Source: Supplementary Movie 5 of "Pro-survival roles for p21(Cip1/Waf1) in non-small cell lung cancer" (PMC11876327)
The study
The authors use human non-small cell lung cancer cell lines with wild-type TP53, with p21 intact or knocked out by CRISPR/Cas9, and image them during normal growth and during and after chemotherapy.

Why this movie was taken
It belongs to a long-term drug washout assay, used as a culture model of tumour relapse. It shows NCI-H1944 p21 knockout cells given vehicle only, the no-drug control for knockout cells given gemcitabine; companion movies show cells with intact p21. Single panel, label-free brightfield in greyscale, with no fluorescent marker displayed. Cells were plated in a 96-well plate and imaged on a CellCyteX system. Vehicle was added at 1 day (about 24 h), left for 3 days, then washed out (about 96 h) and replaced with normal medium; imaging continued for a further 24 days. The printed clock is in hours:minutes, from 00:00 to 672:11, with 169 frames, so about 4 h apart. Scale bar 100 µm.

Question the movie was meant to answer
How do cell number, coverage of the field and cell appearance change over four weeks in p21 knockout cells that receive no drug?

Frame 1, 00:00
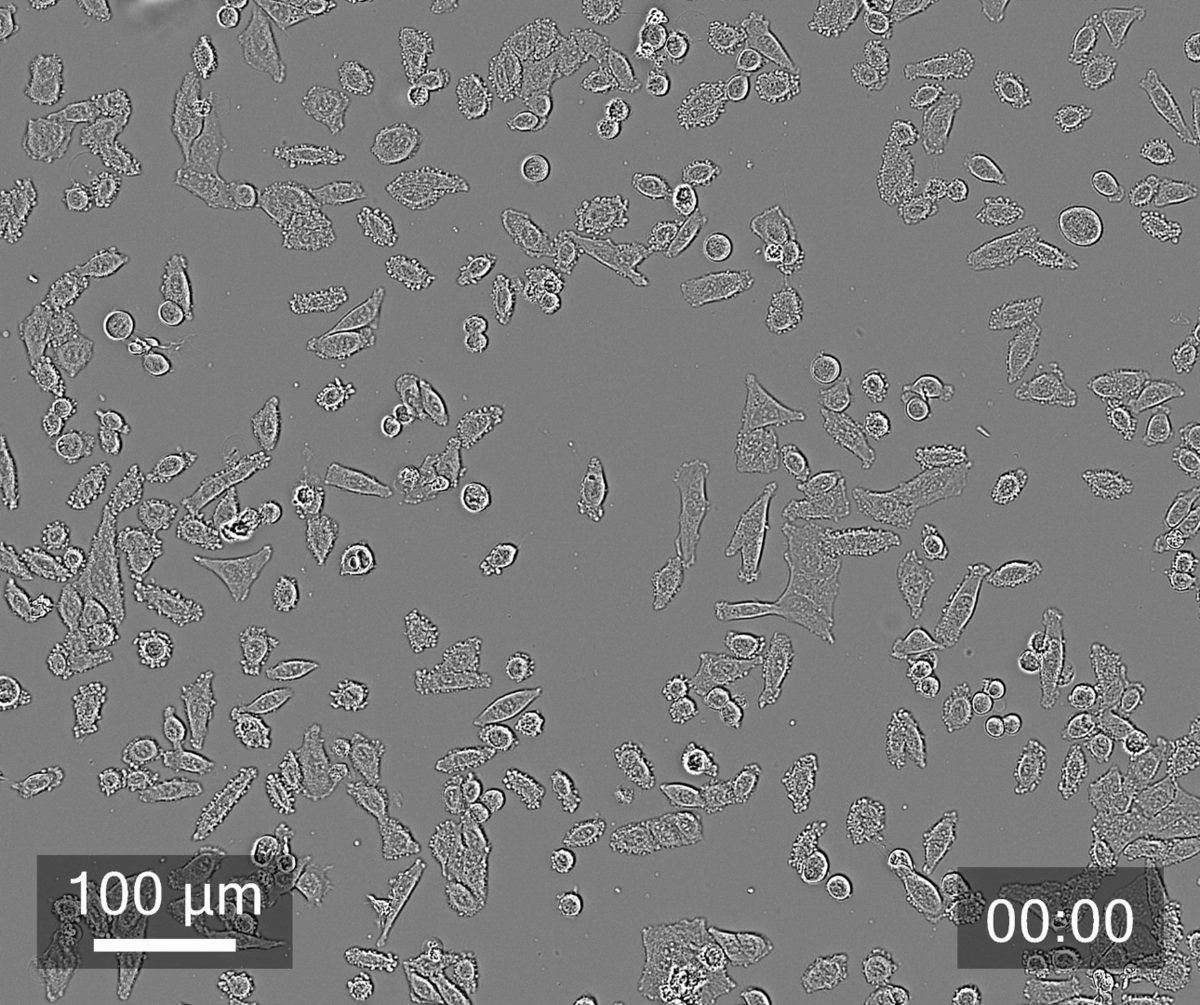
These are human lung adenocarcinoma cells that attach to plastic through integrin adhesions, spread by actin-driven protrusion, and divide until neighbours and nutrients limit them. Their p53 is intact, but its main cell-cycle effector, p21, has been deleted. In other work, p53 induces p21 after DNA damage, including the mild damage left by ordinary replication, and p21 then inhibits cyclin–CDK2 and helps hold RB active, so the cell pauses in G1 or enters quiescence. Knockout cells should lack much of that brake, although p27, p16 (if retained) and crowding could still slow them. This vehicle arm asks how they grow over four weeks without drug, giving the baseline for judging loss or regrowth after gemcitabine.

At time zero, a day before vehicle, the population is sub-confluent and still settling. Single cells and small groups leave much of the substrate bare. Some cells are flat and polygonal or elongated, with firm adhesion, while many are compact with beaded margins, probably small blebs or short protrusions of incomplete spreading. Bright round cells, some paired, could be newly attached, mitotic or just divided, or dying; one frame cannot separate these. A few broad, thin cells already show the population is heterogeneous in size.

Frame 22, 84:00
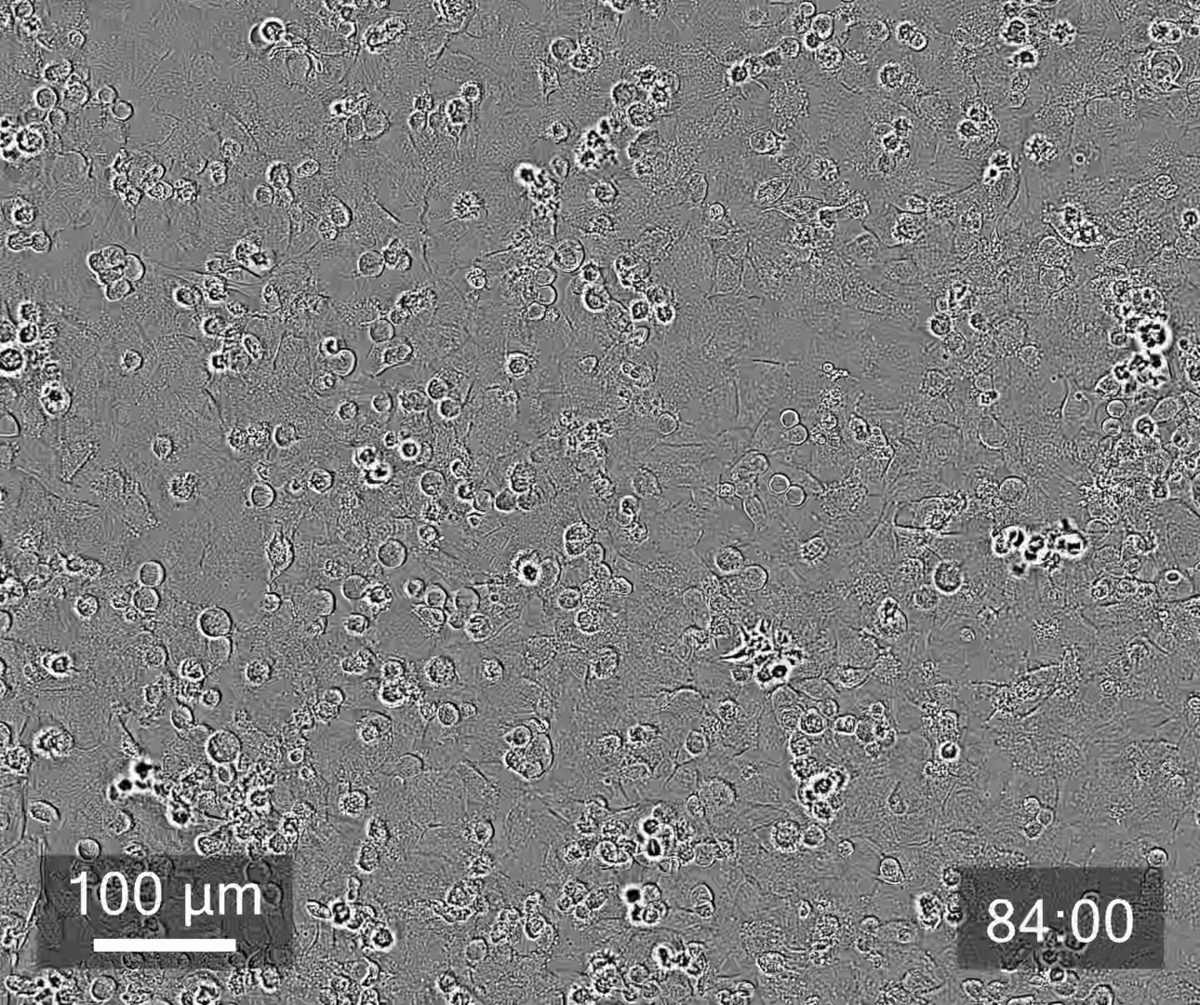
The knockout cells go from scattered islands to a nearly continuous sheet by multiplying as well as spreading. In a sparse part of the culture where outlines can be counted, about 90 cells at 0 h become about 120 by 16 h. Close pairs of small round cells keep appearing there, as expected of recent division, although late attachment or inward migration could add to the gain. Bare substrate falls from just over half the field to about 37% at 16 h, 23% at 28 h and under a tenth by 56 h; almost none is left soon after 60 h. By 28 h broad, thin lamellae have replaced many beaded margins, which supports the earlier reading of incomplete spreading. Once borders merge, coverage no longer reports cell number.

Death is visible well before crowding. One spread cell is a blebbed ball at 8 h and by 12 h a rosette of refractile fragments with fine retraction fibres, still present at 28 h, as in apoptosis. Refractile round cells, single, paired and clustered, then accumulate over the sheet. Some are probably in mitosis, when cells loosen their adhesions and round up, but mitosis usually lasts about an hour, so the ragged clumps more likely include dying or loosely attached cells. A focus change after about 24 h may exaggerate their brightness. Vehicle clearly does not prevent expansion.

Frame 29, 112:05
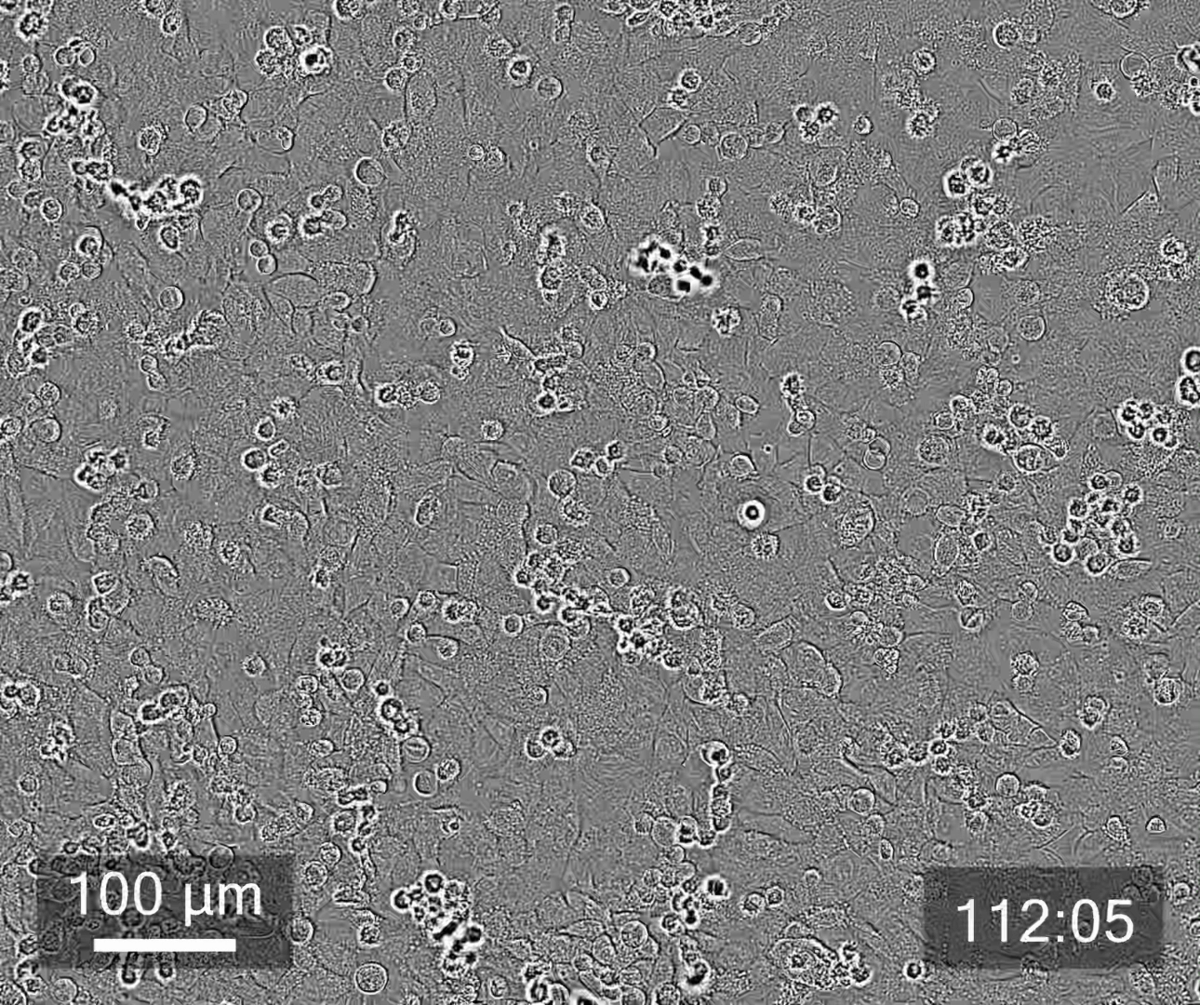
The knockout sheet stays nearly continuous through the change to normal medium at about 96 h, so the attached cells tolerate both the vehicle and its removal. Before the wash, several refractile clumps remain in about the same places from 84 to 96 h while their outlines rearrange. That is too long for one normal mitosis, which supports the earlier reading that they include loosely attached or dying cells, although membership could turn over.

The loose population thins in the single step from 96:00 to 100:34, and the flat, elongated cells beneath become easier to trace. The late time stamp marks the interruption for the wash, so fluid flow probably carried off poorly adherent cells; a slight shift in field or focus after plate handling could contribute. The arrangement of rounded cells changes more in this step than in those just before or after. Rounded chains and clumps are prominent again by 108–112 h, probably through renewed rounding, shedding from the crowded layer or drifting cells gathering together. Division probably continues, but with nearly all the substrate covered and 4 h sampling, these frames show no clear net gain in cell number.

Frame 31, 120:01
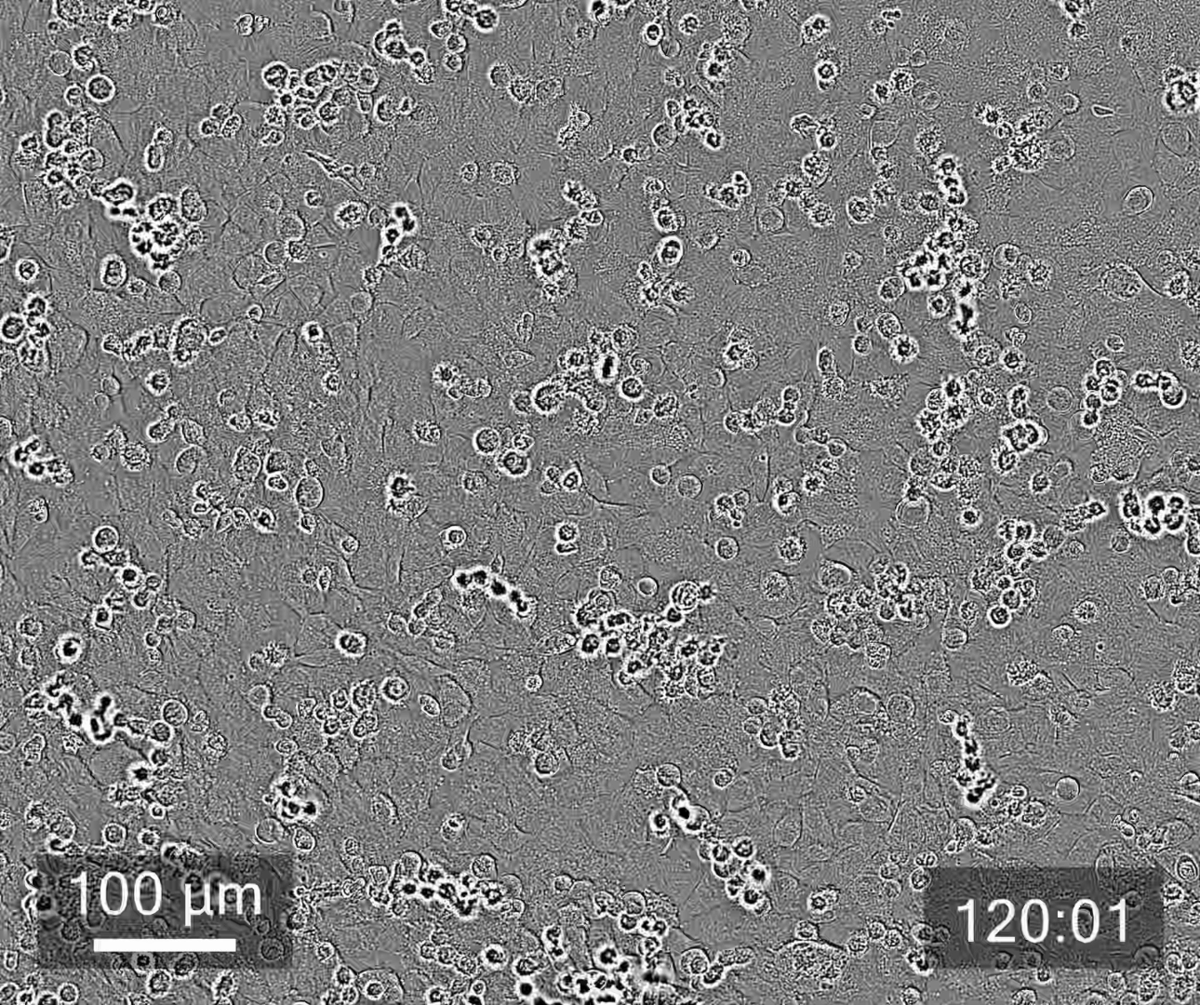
The attached knockout layer stays nearly continuous while rounded cells keep collecting on it, with more chains and compact groups by 120 h than at 112 h. Some groups hold their ground, such as those above the scale bar and at the sheet's centre, and gain or reshuffle members. Others are transient: a large refractile cluster in the upper half and an isolated round cell are gone from their places by 116 h, and a new chain stands near the clock by 120 h. Cells that shift this far between frames are probably poorly anchored, and cadherin contacts or sticky debris could hold them together.

The likely source is a full substrate: daughters of continuing divisions may find little room to respread, while crowding may also push out live or dying cells. The rebuilding of clumps after the wash favours ongoing production over leftover plating debris. Brightfield cannot tell viable rounded cells from apoptotic ones, so this is not yet proof of net growth.

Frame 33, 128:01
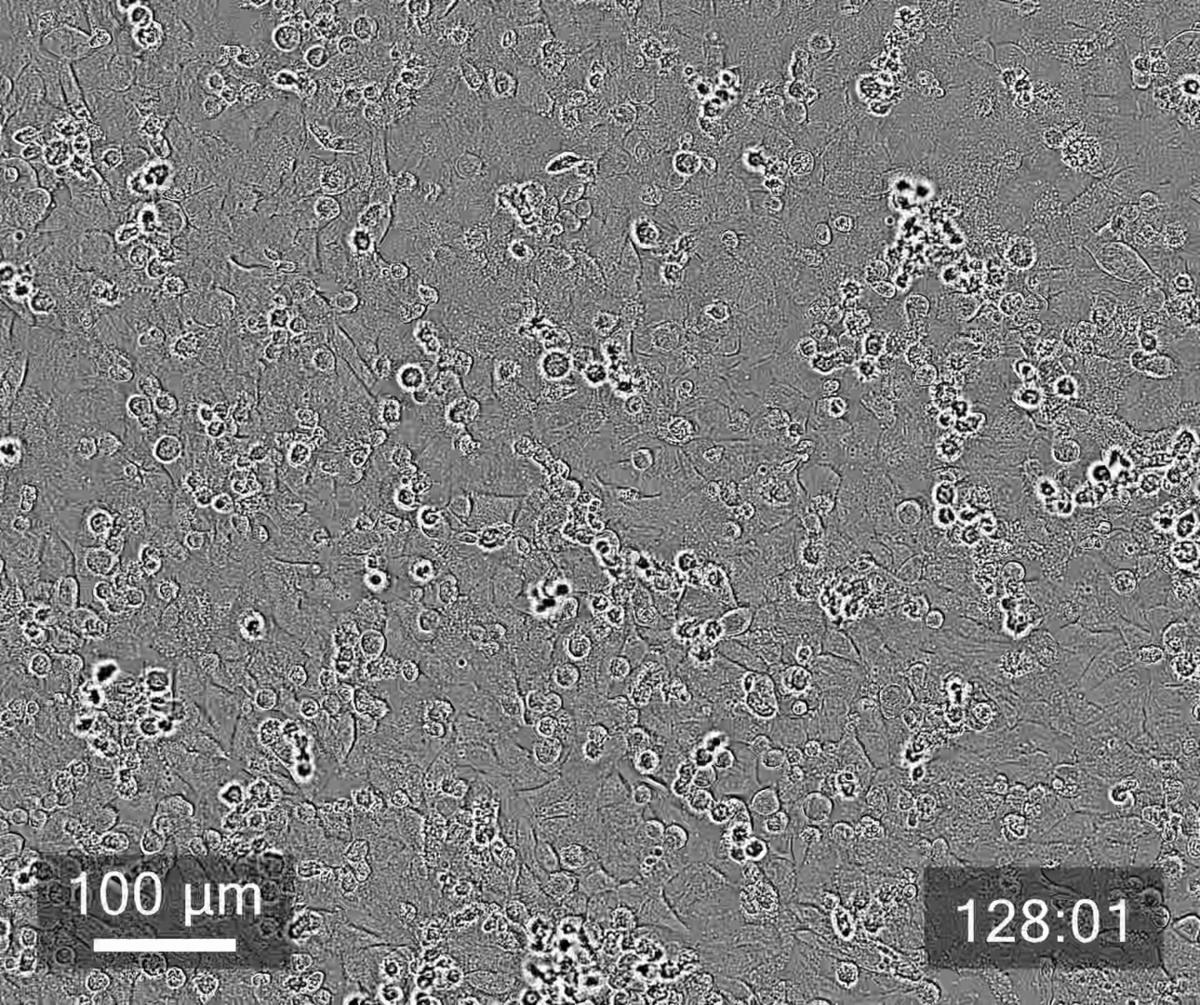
The knockout culture is reshuffling its loosely held cells over a layer that stays attached, with no clear net gain in number. A broad, thin cell to the right of the large upper-right clump keeps its place through all 8 h while changing outline, as expected of a cell gripping the substrate and remodelling its actin edge. The rounded cells around it regroup within 4 h: the upper-right clump splits and then compacts, and a curved chain below it at 124 h has a different arrangement by 128 h. This contrast supports weak anchorage, with cells probably drifting and sticking to one another.

The group at the sheet's centre loosens by 124 h and is mostly replaced by smaller chains by 128 h, so it was less durable than I suggested. Its cells may have respread, detached or moved away; 4 h sampling cannot tell. The bottom-edge clump persists, though its membership may turn over. Division and death probably both continue, but neither can be counted here.

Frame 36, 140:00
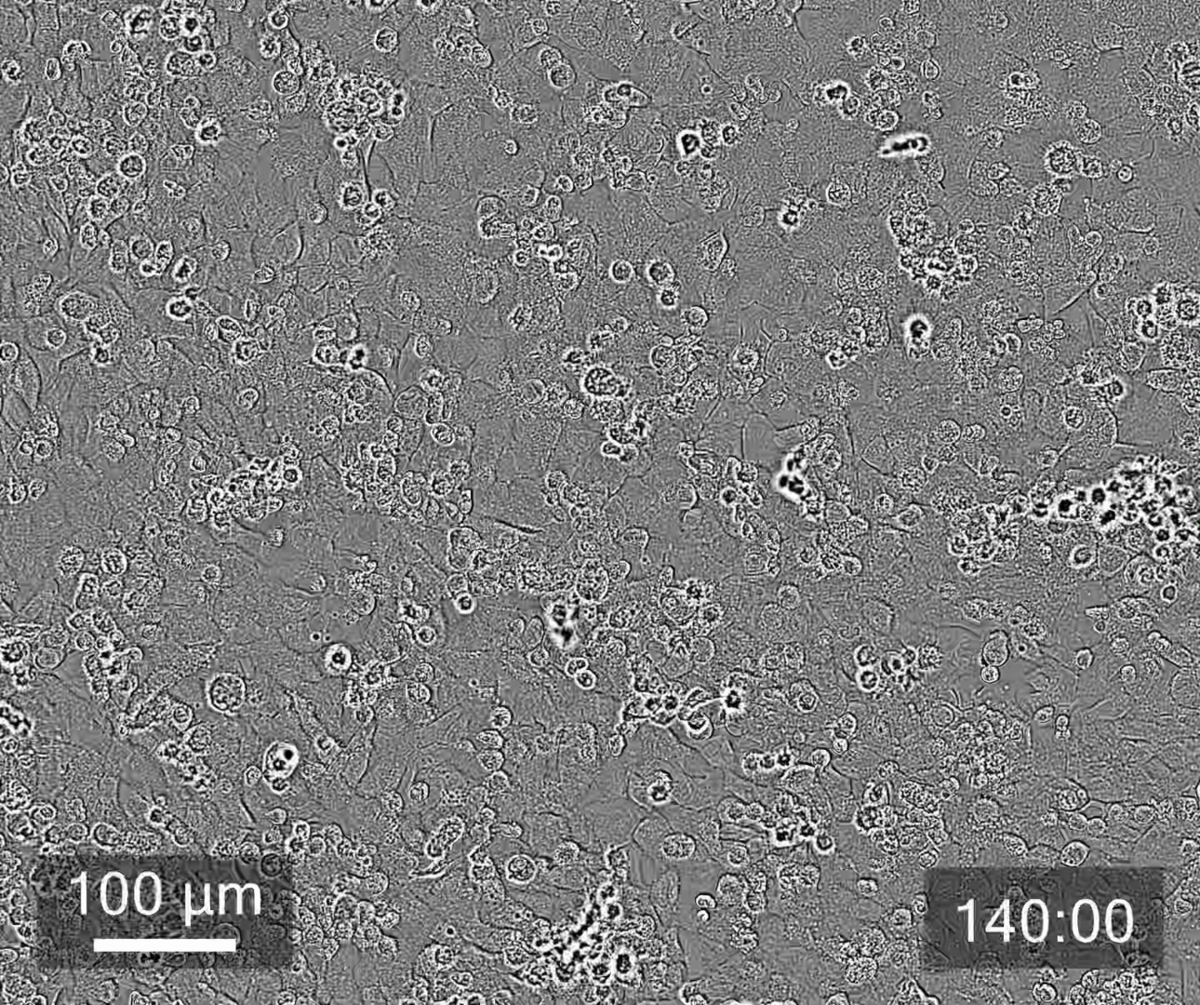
The knockout layer stays attached and nearly continuous while the loose population above it is redistributed, still with no clear net gain in cells. The large upper-right clump splits by 132 h, and by 140 h a smaller, less refractile, granular group occupies that area. Its cells may have drifted away, settled onto the sheet or begun to break down; a small focus change could add to the dimming. Over the same 12 h the right-edge group rearranges and becomes a dense mass trailing a chain, probably by capturing drifting cells, so its growth need not mean local division.

A granular round cell about 25 µm across appears to persist above and to the right of the shrinking clump throughout. That is too long for an ordinary mitosis; it may be stressed, dying or arrested, and polyploidy is possible but cannot be judged without seeing DNA. Similar cells lie elsewhere. Crowding and shedding remain the likeliest background, although brightfield cannot show how much death contributes.

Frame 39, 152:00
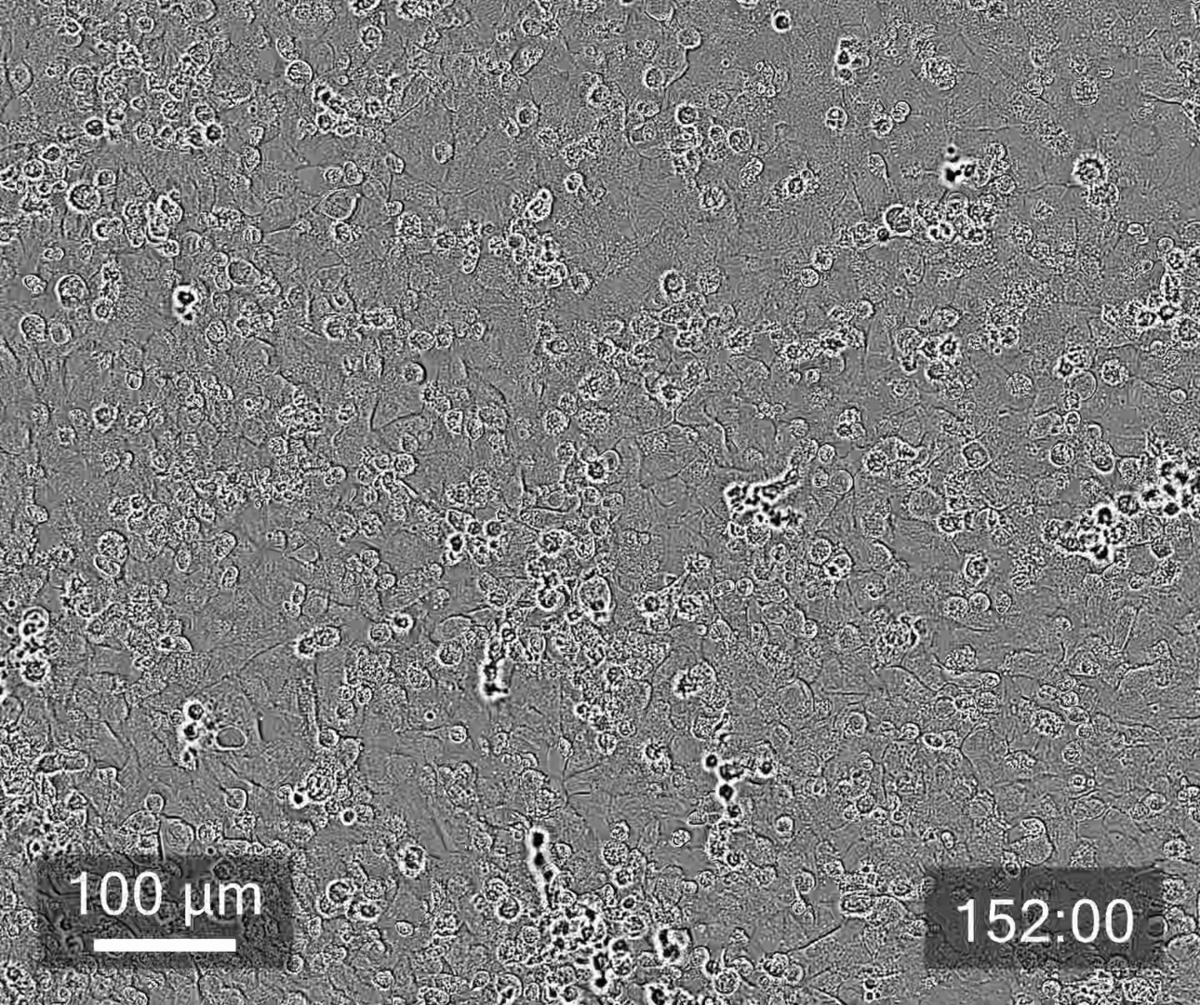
The knockout culture keeps exchanging loosely held cells over an attached layer, with no clear net gain in cells over these 12 h. The dense right-edge mass opens into a broken chain by 144 h, is sparser at 148 h and regathers as a diagonal chain by 152 h. Reversal this quick fits weak cell–cell adhesion and drift better than local growth by division. A clump left of it also disappears by 148 h, and another occupies that area at 152 h.

The upper-right group, which I thought might be breaking down, is a bright chain at 144 h before becoming smaller groups, so its earlier dimming was probably turnover or focus. The large granular round cell nearby, or one like it, remains close to its earlier position, with a scalloped rim by 148–152 h. Those bumps may be blebs, driven by cortical actomyosin contraction; they could accompany stress or apoptosis, but do not prove death.

